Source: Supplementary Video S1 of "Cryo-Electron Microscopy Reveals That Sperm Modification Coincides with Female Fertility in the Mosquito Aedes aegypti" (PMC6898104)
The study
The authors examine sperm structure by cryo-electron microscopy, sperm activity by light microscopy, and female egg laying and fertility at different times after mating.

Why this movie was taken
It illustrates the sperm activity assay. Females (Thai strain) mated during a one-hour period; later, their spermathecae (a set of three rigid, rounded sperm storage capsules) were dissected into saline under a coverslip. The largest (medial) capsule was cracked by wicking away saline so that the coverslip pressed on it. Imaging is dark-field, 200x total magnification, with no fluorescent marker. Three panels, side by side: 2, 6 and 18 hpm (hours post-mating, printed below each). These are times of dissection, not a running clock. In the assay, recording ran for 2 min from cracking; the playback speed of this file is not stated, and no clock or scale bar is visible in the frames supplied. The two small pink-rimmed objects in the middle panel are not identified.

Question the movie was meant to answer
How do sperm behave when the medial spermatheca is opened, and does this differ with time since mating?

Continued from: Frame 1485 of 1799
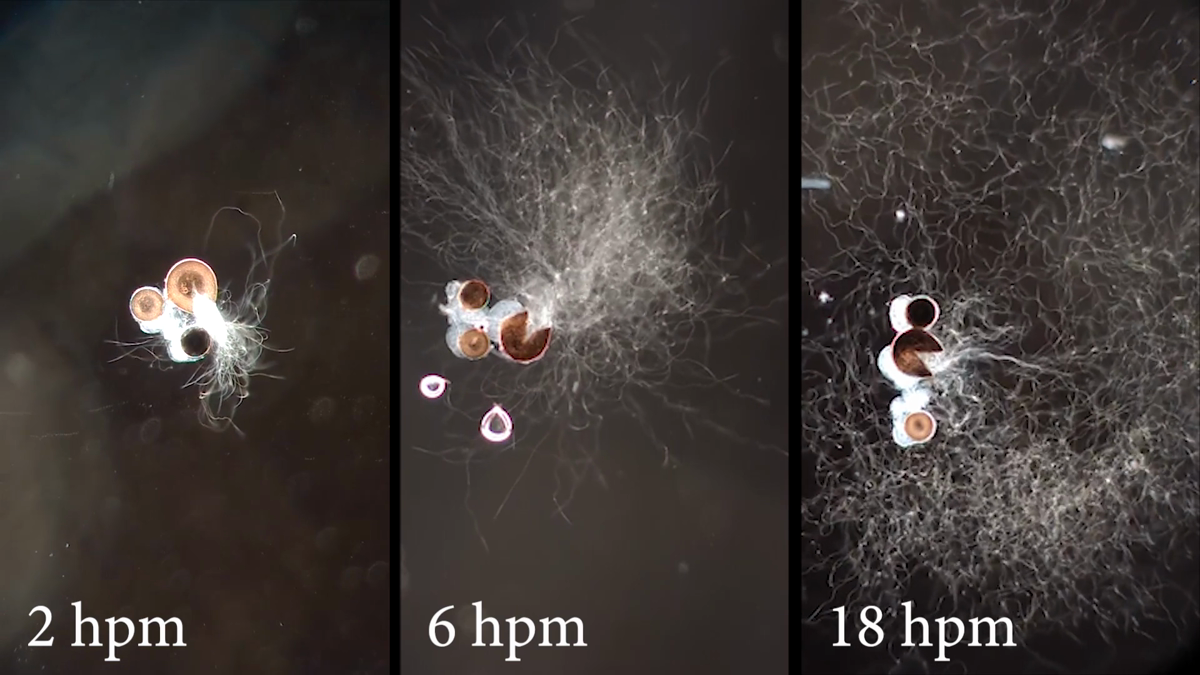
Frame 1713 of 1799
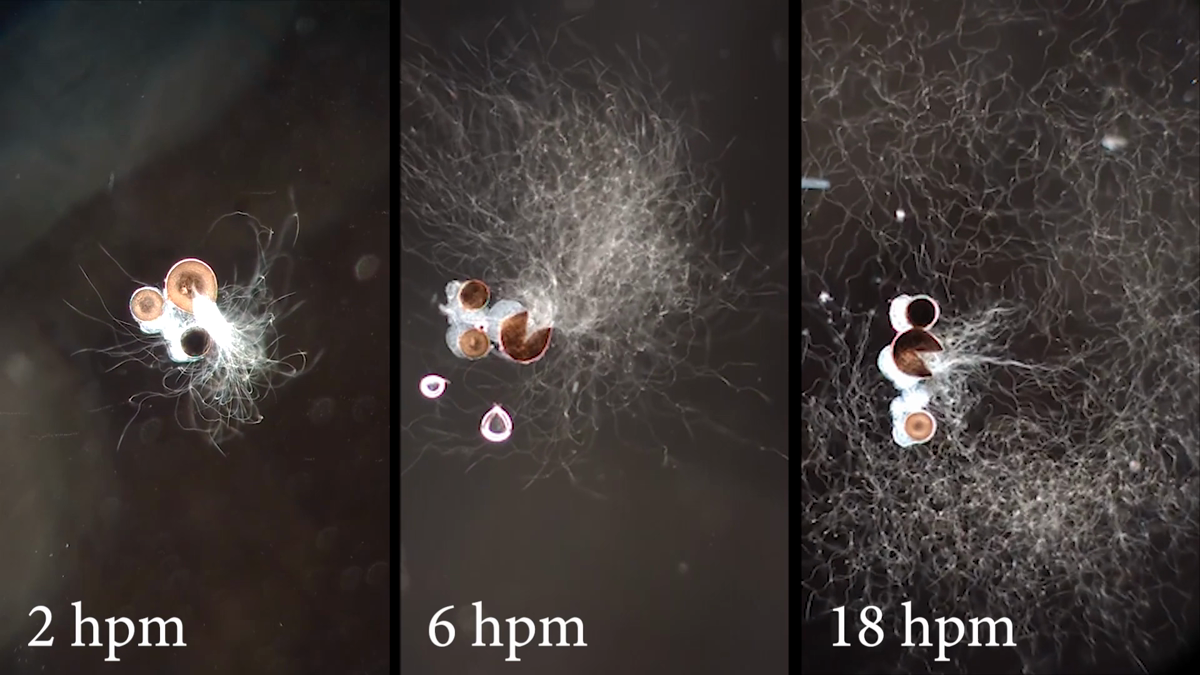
At 2 hpm the sperm mass loosens further, at a steady rate through the interval. Threads lengthen and curl around the dark lateral, more arc beside the medial capsule, and a few reach past the other lateral. This spread in all directions strengthens the case for slow flagellar bending, yet most sperm stay rooted at the crack.

At 6 hpm the sperm shift from a fan anchored in the crack toward a free cloud. The strands at its base thin, the radial pattern softens, and the densest sperm now lie away from the capsule. Some probably remain attached.

At 18 hpm the free sperm stay a disordered mesh. The tethered tufts keep curling and straightening without leaving, so these cells are still active long after release.

The females therefore rank 18, 6, then 2 hpm in dispersal. They rank the same way in how fast the threads change shape: over a few frames, those at 18 hpm take up largely new positions while those at 2 hpm hardly move. Crack size should affect outflow more than the movement of threads already outside, so this supports sperm becoming more readily active during storage, although there is only one female per time.

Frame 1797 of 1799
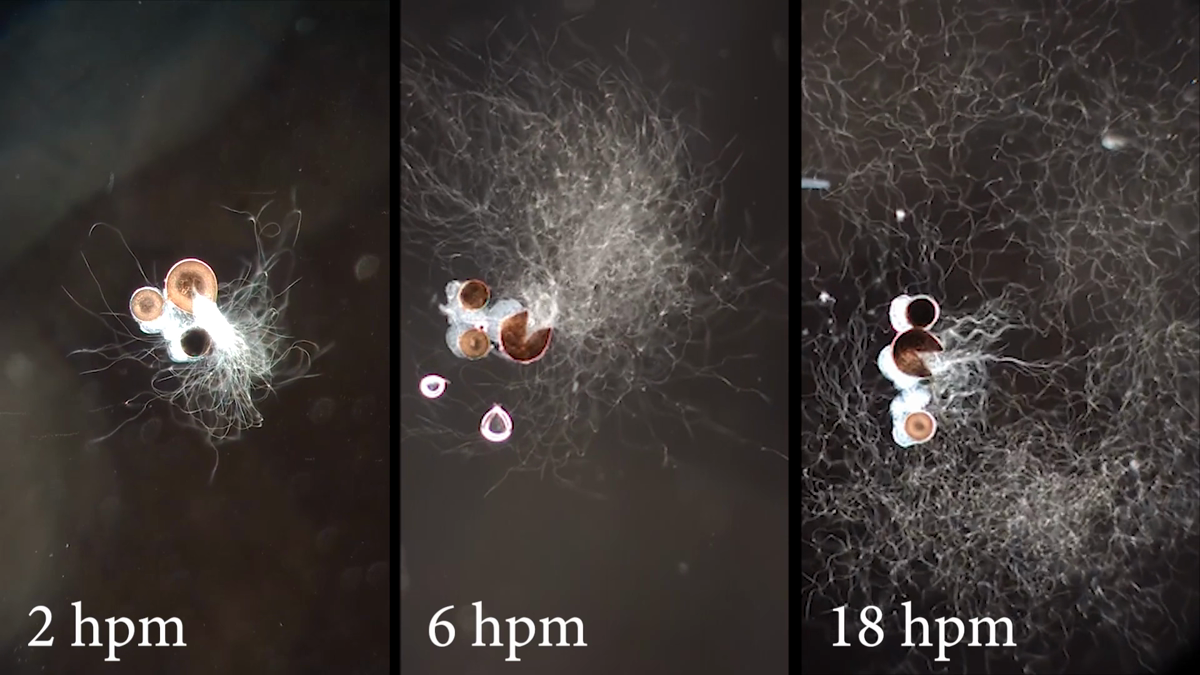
The sperm in all three females end the recording at different stages of release. At 18 hpm the tethered sperm still bend without leaving: the tuft beside the dark lateral goes from fairly straight strands to several wavy ones, while the tuft toward the filled lateral uncurls and curls again. Threads within a strand share the same bends, so neighbouring flagella are probably beating partly in step. The free sperm remain a disordered mesh.

At 6 hpm the cloud holds its extent, and a few sperm form a small curl at the crack, so emptying is nearly but not fully complete. At 2 hpm the fringe is still growing: the thread passing the filled lateral hooks its tip, then straightens as it reaches farther, and another extends well beyond the dark lateral, yet the dense mass stays rooted.

Sperm at 2 hpm can therefore move, but they loosen slowly and few, if any, get away. Storage probably primes motility, loosens the packed sperm, or both; this movie cannot separate the two.

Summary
The spermathecae store sperm as packed, thread-like cells, and each cell moves by its own flagellum. Before cracking (frame 1), the medial capsules glow with light scattered by their contents. All three split at the same point, between frames 85 and 97, exposing dense sperm, so the recordings are lined up on cracking.

At 18 hpm sperm pour out at once, separate and form a swirl by frame 561. The capsule darkens as it empties and is nearly spent by frame 637. The swirl then widens and steadily loses order (frames 713 and 829), becoming a field-wide, disordered mesh by frame 1029, while tethered tufts keep bending to the end.

At 6 hpm sperm emerge as a compact lobe, which opens into a fan (frame 829) and then a largely free cloud (frame 1713), and this capsule darkens more slowly. At 2 hpm a small fringe appears early at the crack and grows gradually, roughly doubling every 300 frames from about frame 500 on. By frame 1797 it surrounds the dark lateral but is still rooted, and the capsule still glows, so many sperm probably remain inside.

Coverslip pressure probably starts release. Flagellar beating probably drives most later dispersal.

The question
The movie answers this partly. It shows clearly that these three females differ: frames 561 and 829 show an 18 hpm crowd spread widely, a 6 hpm bundle still opening, and 2 hpm sperm mostly held at the crack. The threads also change shape fastest at 18 hpm, more slowly at 6 and slowest at 2 hpm, even where they lie apart from the crowd. The 2 hpm sperm do loosen (frames 1029, 1257, 1797), but slowly. The order fits sperm becoming more active, more easily separated, or both, with time since mating. The movie cannot separate these causes or exclude differences in crack size and pressure, because it shows one female per time, does not resolve beat frequency, and has no stated playback speed. Replicates are needed to show that time since mating is responsible.

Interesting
1. Sperm at 18 hpm align into a swirl (frame 561) that widens and outlasts most of the outflow (frames 713, 829) before dissolving (frame 1029). Flagella may steer one another through contact and fluid drag, as in simulated sperm suspensions that swirl when dense [PMC5908526]. I am confident of the pattern but only moderately of the cause, and the specks here are probably stuck, so they cannot exclude flow. Tracking sperm alongside tracer beads, at several dilutions, would separate swimming from flow.

2. Sperm at 2 and 6 hpm loosen progressively after cracking, and the 2 hpm fringe grows by a nearly constant proportion rather than starting suddenly. Saline may activate the sperm or dilute something that binds them, or each freed sperm may help loosen its neighbours. The growth is clear, but its cause is uncertain and slow pressure changes could contribute. Capsules could be opened without pressure in saline, spermathecal-gland extract or a motility inhibitor, while measuring beat frequency and separation.

3. Tethered sperm at 18 hpm bend together in strands without leaving (frames 1257, 1797). They may be entangled, joined by a secretion, or drawn into step by the fluid they move. I am fairly sure they share bends but unsure why they stay. High-speed imaging and gentle enzyme treatment could test this.

